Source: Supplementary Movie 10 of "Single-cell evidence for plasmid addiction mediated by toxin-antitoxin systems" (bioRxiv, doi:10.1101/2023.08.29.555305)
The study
The authors build a system to remove a plasmid from living Escherichia coli on demand. Arabinose switches on the I-SceI enzyme, which cuts a site placed on a mini-F plasmid. Different toxin-antitoxin systems are cloned into this plasmid, and cells are followed one by one.

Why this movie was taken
It is one of a series covering several systems. Here the plasmid carries tacAT (label in frame), whose toxin acetylates glycine tRNA. Strain FN053 (MG1655 background) is in a microfluidic chip, perfused with arabinose medium from time 0. Green: SopB-mNeongreen, which forms foci on the plasmid (may look yellow over red). Red: HU-mCherry, marking the chromosome. The strain also carries a sulA-bfp SOS reporter (fire colours in the figure); whether it is displayed here is not stated. Fluorescence is overlaid on phase contrast. Single panel, one image every 15 min, printed clock 0 to 16 h. Scale bar length not stated.

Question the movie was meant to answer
What happens to plasmid foci, growth, division and cell appearance when removal of a tacAT-carrying plasmid is induced?

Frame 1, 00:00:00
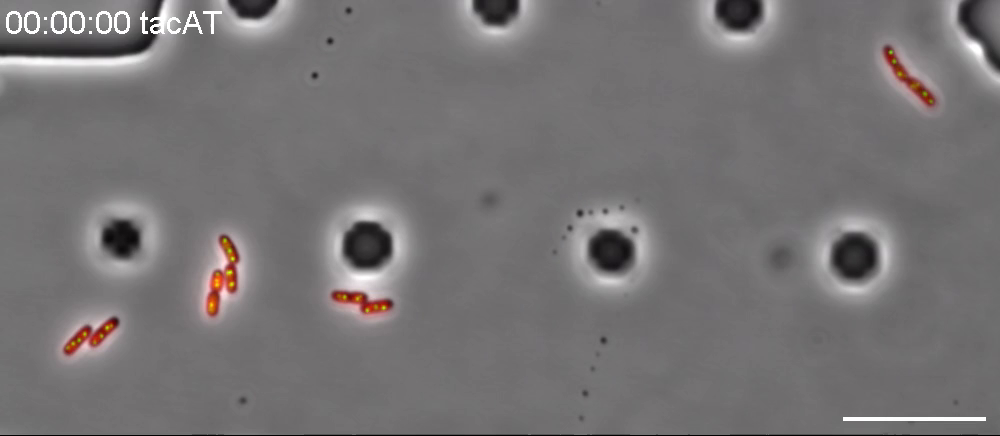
These E. coli cells all still carry the tacAT mini-F plasmid and are stably inheriting it. SopB-mNeongreen forms about two to four discrete foci in most cells, strung along the long axis over the HU-marked nucleoid. That spacing fits the known F partition system, in which SopB loads at the plasmid's centromere and the SopA ATPase distributes plasmid copies along the nucleoid so that each daughter inherits some. One focus may hold more than one copy.

While the plasmid is present, the TacA antitoxin should be made continuously and hold TacT in an inactive complex. TacT, if freed, acetylates the amino acid on glycyl-tRNA and so blocks translation. Arabinose is now inducing I-SceI; the cut plasmid should be degraded, probably by RecBCD. Without the gene, antitoxin lost to proteolysis and dilution cannot be replaced, so the experiment asks whether enough TacT is released to stop growth or kill.

At time 0 the cells look healthy: short, smooth rods, mostly in end-to-end or side-by-side groups that suggest recent division. Two cells in the group of four have a brighter, more diffuse signal around their foci, perhaps from more HU-mCherry, unbound SopB or, if displayed, the SOS reporter. One frame cannot show growth rate.

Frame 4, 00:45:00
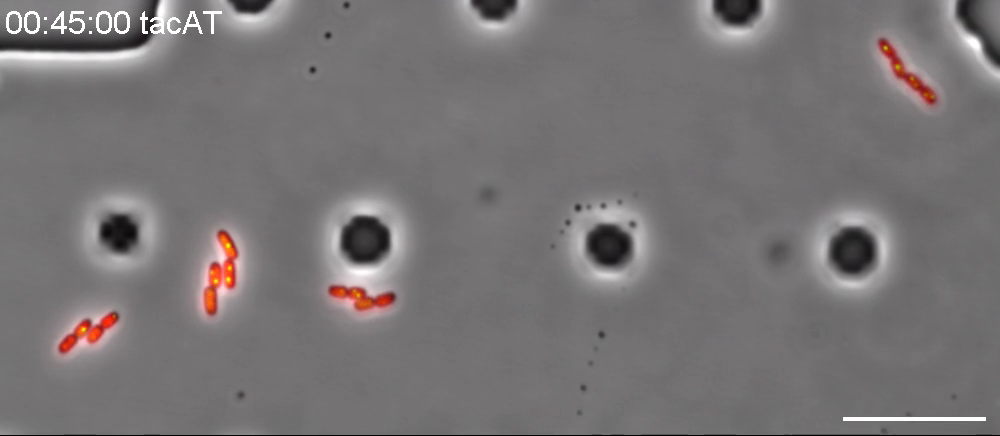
The cells are now losing the tacAT plasmid. SopB foci disappear over these 45 minutes, cell by cell: the lowest cell of the group of four keeps one clear focus until 00:30 and has none by 00:45, two cells of the lower-left group are already empty, and others still hold one to three. This is what I-SceI cutting followed by degradation of the cut DNA should produce, at different times in different cells.

As foci vanish, a diffuse signal brightens in many cells, probably SopB-mNeongreen released from the lost centromeres. HU-mCherry also brightens, by about a quarter to a half, perhaps because it accumulates faster than slow growth dilutes it. No signal like the SOS reporter in the companion empty-vector and ccdAB movies appears, so an SOS contribution is not supported, although the reporter may not be displayed here.

Division has not stopped: cells in the other three groups constrict at mid-length into shorter units. Yet total cell area rises by only about 8%, against roughly half in the empty-vector movie over the same time. The arabinose medium alone therefore seems an unlikely cause. Early TacT release or a lag specific to these cells could explain it, but many cells still keep a focus and presumably some antitoxin synthesis.

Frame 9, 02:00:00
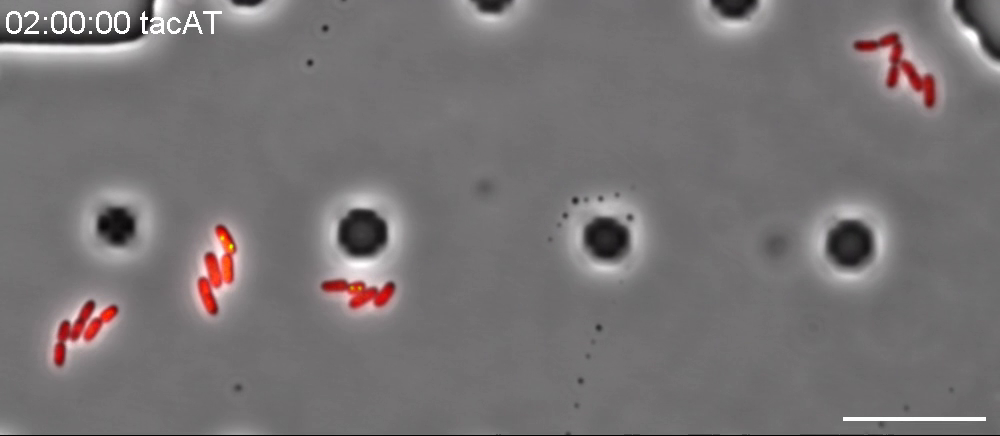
Most cells have now lost visible plasmid but grow and divide faster than before, so TacT has not imposed an early arrest. In the group beside the chamber edge, the last SopB foci disappear by about 01:15; the chain then lengthens, buckles and gains cells, and its area rises by about three quarters between 00:45 and 02:00. The lower-left group grows by about half and also gains cells. Residual TacA probably still restrains TacT, or too little toxin is free to stop translation.

The group of four remains four cells and grows by only about a fifth. Its uppermost cell fluctuates between one and two foci and shows two well-separated ones at 02:00, so copies may overlap at times, or a survivor has replicated and been partitioned. One cell in the group beside the pillar also keeps plasmid, showing two adjacent foci at 02:00. The groups that lost plasmid earliest are thus growing fastest, which argues against rapid intoxication.

Diffuse SopB-mNeongreen fades most in the two focus-free groups. Dilution by this growth, or turnover without plasmid-borne synthesis if its gene is on the plasmid, could explain it.

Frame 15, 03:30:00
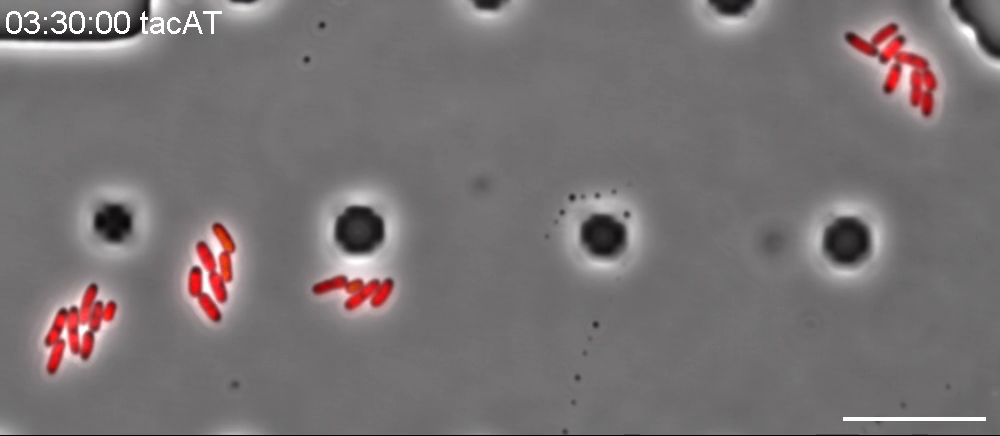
The last visible tacAT plasmids have now been lost, so TacA can no longer be replenished wherever loss is complete. In the uppermost cell of the former group of four, two SopB foci persist until about 02:30, one remains at 02:45, and none is clear by 03:00. The late plasmid-bearing cell beside the pillar has one bright focus at 02:15 and none by 02:30.

Growth continues unevenly. The two lower cells of the former group of four divide, making six cells, and the lower-left group enlarges about 1.7-fold in 90 minutes. The chamber-edge group, among the first to lose plasmid, enlarges about 1.5-fold but is slowing by 03:00 to 03:30, and some of its cells begin to show dark, DNA-poor poles. The empty-vector movie more than doubles in this interval, so TacT is probably starting to slow translation, first where TacA has had longest to decay.

The uppermost cell and its neighbour do not divide and keep a diffuse SopB-mNeongreen signal, as does the small cell beside the pillar. This supports dilution by growth as one cause of the fading elsewhere, though recent release from lost plasmids also contributes. No cell lyses or filaments.

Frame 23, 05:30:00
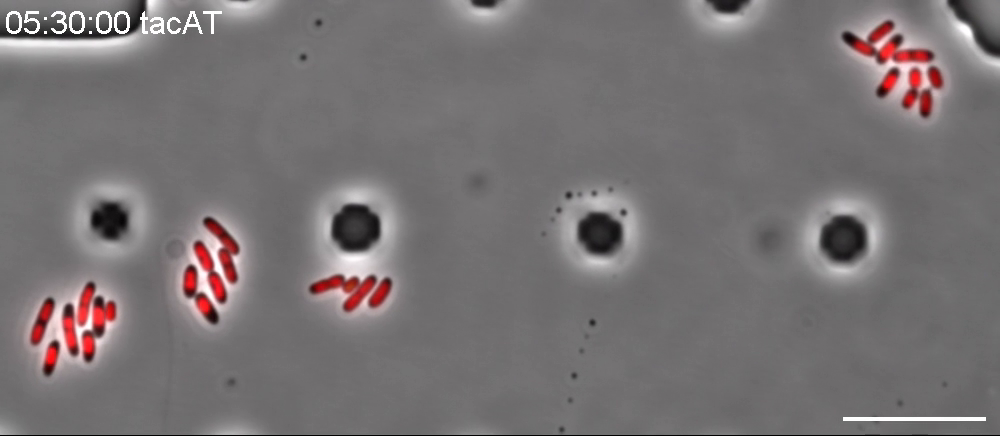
Most cells have now almost stopped multiplying, and their chromosomes are compacting, the first strong sign that TacT is free and blocking translation. From about 03:45 to 04:30, HU-mCherry draws into bright mid-cell masses and leaves DNA-poor poles in the lower-left and chamber-edge groups and in the lower cells of the former group of four. Growth ends unevenly: the chamber-edge group is nearly static, whereas the lower-left group and the group of six still enlarge by about a fifth to a quarter, without much division. Translation inhibitors such as chloramphenicol compact E. coli nucleoids in other work (PMC4488752). A general stress response could contribute.

The envelope also begins to fail. A pale, round, bleb-like body appears beside the group of six at 05:15, about one cell wide, and swells to about one and a half cell widths by 05:30. Swelling in place fits a membrane bleb better than drifting debris, although its neck and parent cell are not visible.

The uppermost cell, which lost plasmid late, still elongates without dividing and shows only mild compaction, as expected if it retains TacA longer. Yet the cells beside the pillar also compact little, so timing of plasmid loss alone does not explain the differences.

The uppermost cell's diffuse SopB-mNeongreen falls to background by about 04:30 without division, so turnover probably matters as well as dilution. The small cell beside the pillar keeps its diffuse signal, so turnover differs between cells.

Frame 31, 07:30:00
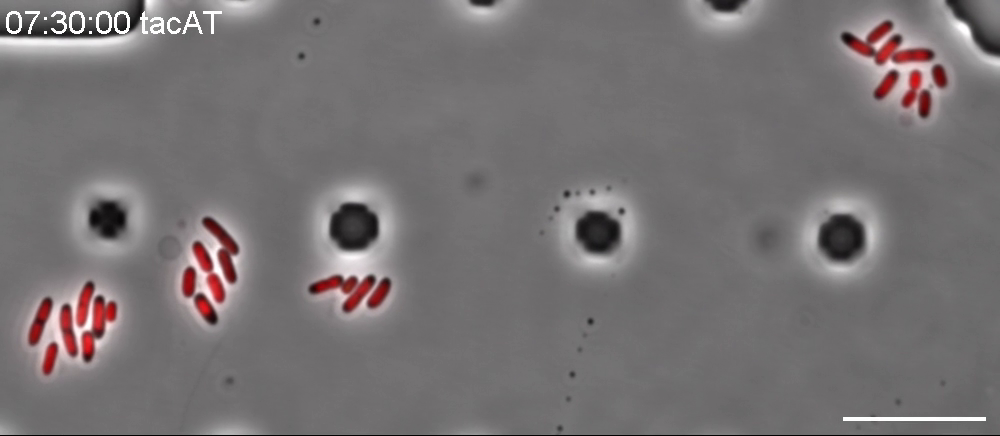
The tacAT cells have gone from stalled growth to envelope disturbance and nucleoid dispersal: no group gains cells or area after about 06:00, and even the late plasmid-losing uppermost cell no longer clearly elongates. This fits sustained inhibition of translation by TacT.

The bleb-like body beside the group of six swells to nearly two cell widths by 06:00 and then holds its size. A smaller one appears nearby at about 06:00, and another grows below the chamber-edge group from 06:15 to about one cell width, with a trace of HU-mCherry inside, so some cytoplasm may have entered it. Blebbing means membrane is escaping through a weakened wall or envelope; how blocked translation would cause this is unknown.

Several compact nucleoids spread through their cells. The clearest are one inner cell of the group of six by 06:00, the lowest cell of the lower-left group by 06:45, and an outer cell of the group of six by 07:30. Each cell also shrinks, by roughly a tenth, which suggests lost turgor or cytoplasm. The inner cell becomes slightly paler in phase contrast, but the other two stay phase-dark, so dispersal does not by itself show leakage or death.

Neighbours keep compact nucleoids, so the change is asynchronous. HU-mCherry dims gradually in many cells, consistent with turnover without resynthesis, though bleaching may contribute.

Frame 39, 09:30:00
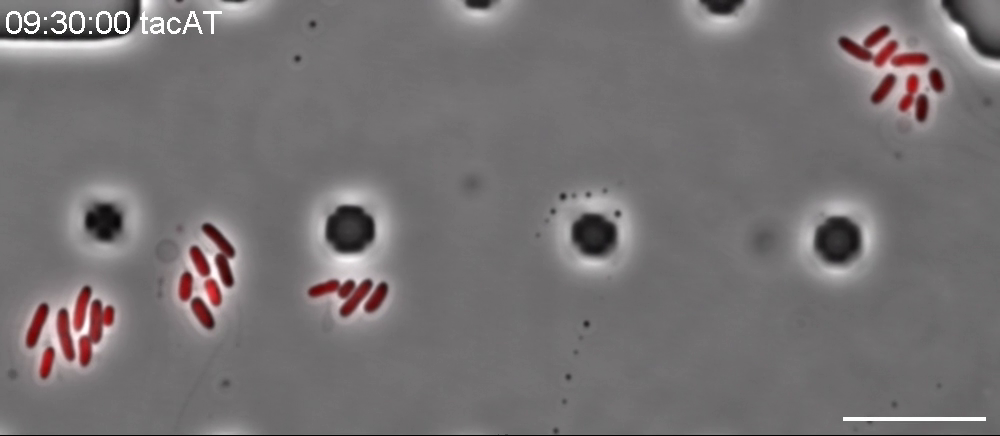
The non-growing tacAT cells are now losing their compact nucleoids in nearly all groups, with no growth or division in two hours, as expected if TacT still blocks translation. The leftmost cell beside the pillar loses its DNA-poor pole between 08:00 and 08:15, and HU-mCherry then fills it evenly. In the lower-left and chamber-edge groups the remaining DNA-poor poles and gaps also close by about 09:00.

Blebbing accompanies this. Below the pillar group a faint, thin projection at about 07:30 to 07:45 lengthens and rounds into a teardrop by 08:30, its narrow end pointing back at the cells. It forms as the leftmost cell's nucleoid disperses, so the two may share a cause, although the attachment is hidden. Another faint round body appears beside the chamber-edge group by 08:45. The large bleb beside the group of six stays unchanged, so these bodies are stable and do not burst.

The lowest cell of the group of six changes more slowly: its bright nucleoid spreads and dims gradually, while the cell stays phase-dark. Gradual relaxation could reflect declining energy or changes in RNA and DNA-bound proteins.

The uppermost cell, which lost plasmid late, and its neighbour remain phase-dark with dim HU, so they have probably kept most of their cytoplasm. HU-mCherry keeps fading in most cells, through turnover or bleaching. All cell outlines persist.

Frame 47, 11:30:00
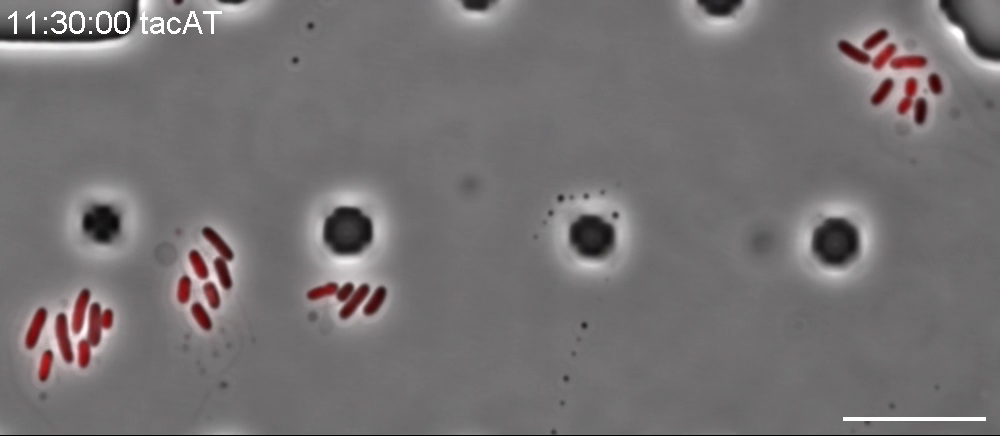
The tacAT cells remain fully arrested, with no growth or division for another two hours, consistent with TacT still blocking translation. Arabinose has not yet yielded any plasmid-free cell that escapes.

Deterioration is uneven. In the group of six, the inner cell that had the brightest HU-mCherry loses about half of it between 09:30 and 11:30, while its outer neighbour barely dims. Bleaching alone should not single out one cell. This cell was already paler in phase contrast than its neighbours, so it is probably losing protein through a leaky envelope, though local HU degradation is possible.

Other cells shrink without emptying. The lowest cell of the group of six loses about a tenth of its length and a fifth of its area, with a visible step between 10:30 and 10:45, and the long middle cell beside the pillar also shortens by about a tenth. Lost turgor or cytoplasm would explain this. Small particles appear below the group of six at 10:45; they could be released material or debris carried by the flow. The blebs formed earlier persist without bursting.

The late plasmid-losing uppermost cell and its neighbour stay phase-dark with little HU signal, so their envelopes probably still hold. No cell bursts, and arrest without visible lysis does not distinguish dormancy from death.

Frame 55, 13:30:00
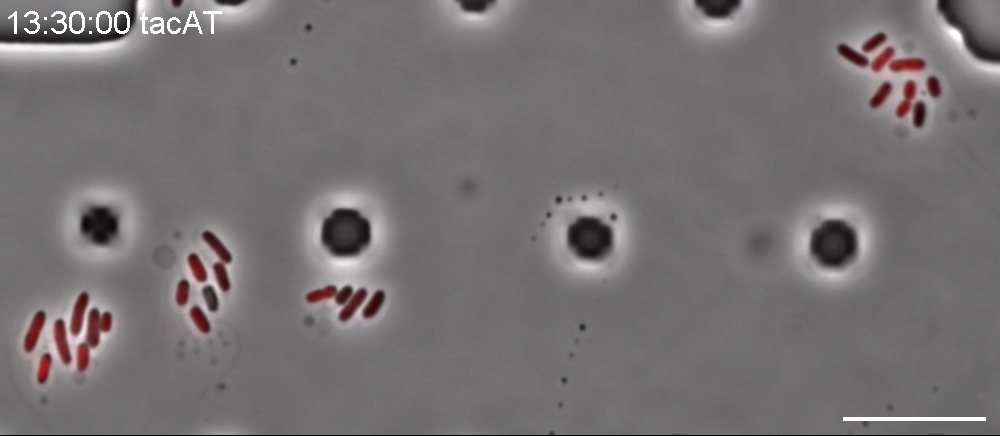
One cell has lost nearly all its HU-mCherry, and a second has started to. The first is the inner cell of the group of six that had already faded by 10:30. Its signal drops most between 11:45 and 12:30 and is almost gone by 13:15, leaving a grey, intact rod. This supports slow protein loss through a damaged envelope, with the peptidoglycan wall probably preserving its shape. Because HU binds DNA, chromosome degradation or HU proteolysis may also contribute. The cell is probably dead, since bleaching would not single it out.

The short outer cell of the same group loses more than a third of its signal by 13:30, whereas the other inner cell and the lowest cell barely dim. The small cell beside the pillar loses about as large a fraction, but as part of a slow, steady decline while it stays phase-dark.

A new pale, rounded cap appears at the lower pole of one cell in the lower-left group by 13:00, about as wide as the cell, and remains there. It resembles the earlier bodies and is probably another membrane bleb, so envelope failure continues long after growth stops.

All other cells remain arrested, and most stay phase-dark, so sustained TacT activity still explains the population better than rapid lysis does. No plasmid-free cell has resumed growth.

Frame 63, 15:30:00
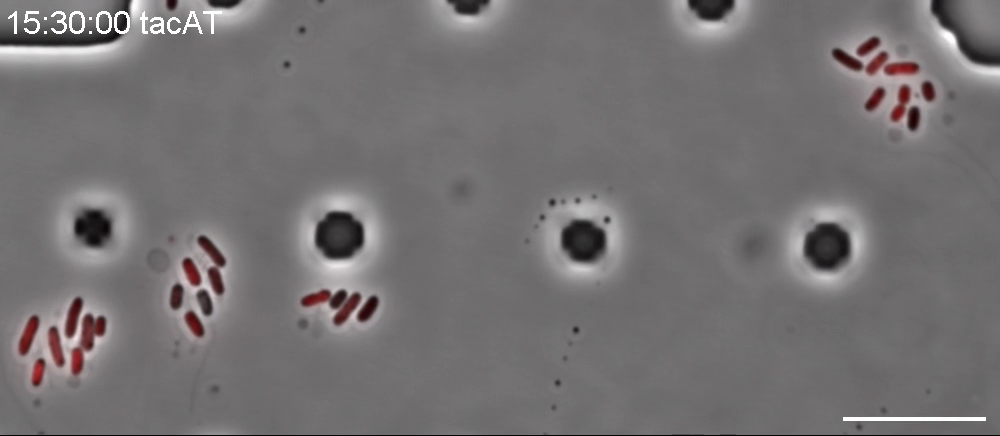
A second tacAT cell now loses most of its HU-mCherry, so slow, cell-by-cell deterioration continues within the arrested population. It is the short cell on the outer side of the group of six, which had begun to fade earlier. Its signal falls by more than half from 13:30, becomes patchy by about 14:30, and is mostly gone by 15:30, while the lowest cell of the group hardly dims. A pale cell in the chamber-edge group also starts to lose HU faster than before, falling by more than a quarter.

The outer cell is paler in phase contrast than it was before it faded, but still darker than the emptied one, so it has probably kept part of its cytoplasm. Selective loss of HU, by proteolysis or chromosome breakdown, is therefore as plausible here as a leaky envelope. The small cell beside the pillar reaches similarly low HU by slow decline and stays dark, so low HU alone does not show a damaged envelope.

No cell grows, divides or bursts, the blebs persist, and the late plasmid-losing uppermost cell remains phase-dark. About ten hours of near-complete arrest fits sustained TacT inhibition of translation, with loss of integrity a variable consequence. Whether the intact cells could recover is untested here.

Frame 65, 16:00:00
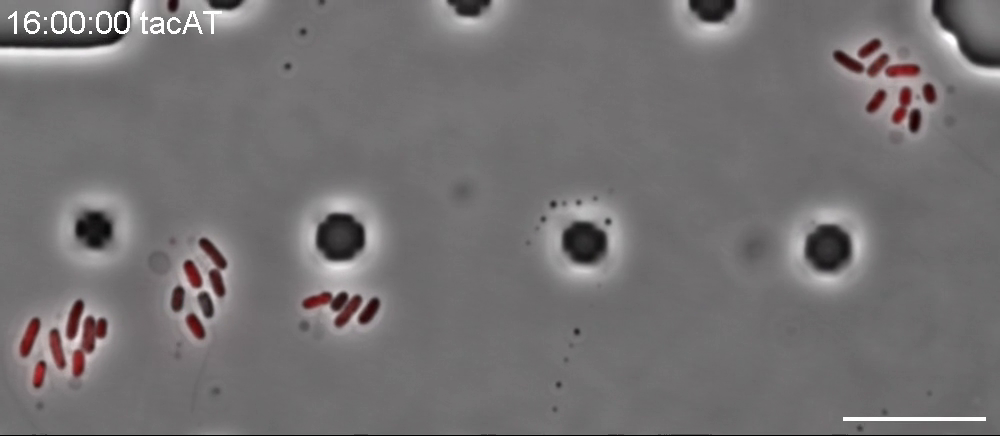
The tacAT cells stay arrested to the end of the movie: over this last half hour no cell grows, divides, bursts or regains a SopB focus. HU-mCherry remains spread fairly evenly through most cells, and the two depleted cells in the group of six stay nearly empty of it. A third, a pale, mottled cell in the chamber-edge group, loses about another quarter of its signal in these 30 minutes, so deterioration is still spreading cell by cell. The blebs keep their shape, and the rigid wall probably holds even damaged cells as rods.

Across the 16 hours, plasmid loss came first, division continued for a while, and then arrest set in with nucleoid compaction, followed by blebbing, nucleoid dispersal and shrinkage. That delay fits gradual TacA depletion freeing TacT to block translation, though the movie measures neither protein nor translation. In the companion empty-vector movie, cells that lose their plasmid keep multiplying and fill the chamber, so plasmid loss and arabinose medium alone do not cause arrest. A plasmid with inactive TacT would tie it to the toxin's activity. Whether the phase-dark cells are dormant or dead remains unresolved.

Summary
The tacAT plasmid normally replenishes the TacA antitoxin, which holds the TacT toxin inactive. At time 0, E. coli cells are short rods with several SopB foci each. Arabinose induces I-SceI, and foci disappear unevenly: many by about 01:15, the last by about 03:00. Growth is slow in the first 45 minutes, then speeds up, fastest in groups that lost plasmid first, and most groups gain cells by 03:30. The chamber-edge group slows from about 03:00. From about 03:45 nucleoids compact clearly, and growth stops by about 06:00. This delay fits gradual TacA depletion freeing TacT to acetylate glycyl-tRNA and block translation, although neither protein nor translation is measured.

From 05:15 bleb-like bodies swell beside the cells: first at the group of six, then at the chamber edge (06:15), the pillar group (07:30) and the lower-left group (13:00). Compact nucleoids disperse between about 06:00 and 09:00, cells shrink, and HU-mCherry dims. In the group of six, one cell is nearly empty of HU by 13:15 and a second by 15:30; a chamber-edge cell is following by 16:00. Most cells end as intact, phase-dark rods.

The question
The movie answers most of it. Plasmid foci disappear (00:00 versus 03:30), growth and division continue for some hours, then stop and do not resume. Cell number goes from roughly ten to about twenty-six, and total cell area rises about 2.5-fold by 05:30 and then stays flat or falls. In the companion empty-vector movie, area rises about 17-fold by 05:30 and cells fill the chamber, so plasmid loss and medium alone do not cause the arrest. Appearance changes in order: nucleoid compaction, blebbing, nucleoid dispersal with shrinkage, and HU loss in a minority. No bursting or marked filamentation is visible, and no SOS-reporter signal is seen, though it may not be displayed.

The sequence is clear; the cells' fate is not. A toxin-dead plasmid cut in the same way would tie the arrest to TacT activity. Viability and regrowth are untested.

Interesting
1. Translation-inhibited cells bleb. Pale round or teardrop bodies grow in place, up to nearly two cell widths, and last for hours; one carries a trace of HU-mCherry. Lost synthesis of envelope proteins or wall-repair enzymes could weaken the envelope. That they form is fairly certain; their origin in a particular cell is not. Test: inner- and outer-membrane markers with a wall stain, compared with chloramphenicol.

2. Nucleoids compact, then spread as cells shrink. Compaction could report blocked translation; spreading could follow energy loss, HU dissociation or lost turgor. Several cells end about 10–20% shorter at 16:00 than at 07:30, partly in visible steps. The shortening is fairly certain, its cause is not; the small pillar cell does not shorten. Test: DNA dye, ATP sensor and membrane dye during plasmid loss, with osmotic shifts.

3. Neighbours lose HU-mCherry at very different times. Uniform bleaching cannot explain this. Fast-losing cells are paler, suggesting leakage; others reach low HU slowly while staying dark, so HU turnover is plausible. Test: a second cytoplasmic protein, propidium iodide and protease mutants, then arabinose washout with restored TacA to score recovery.

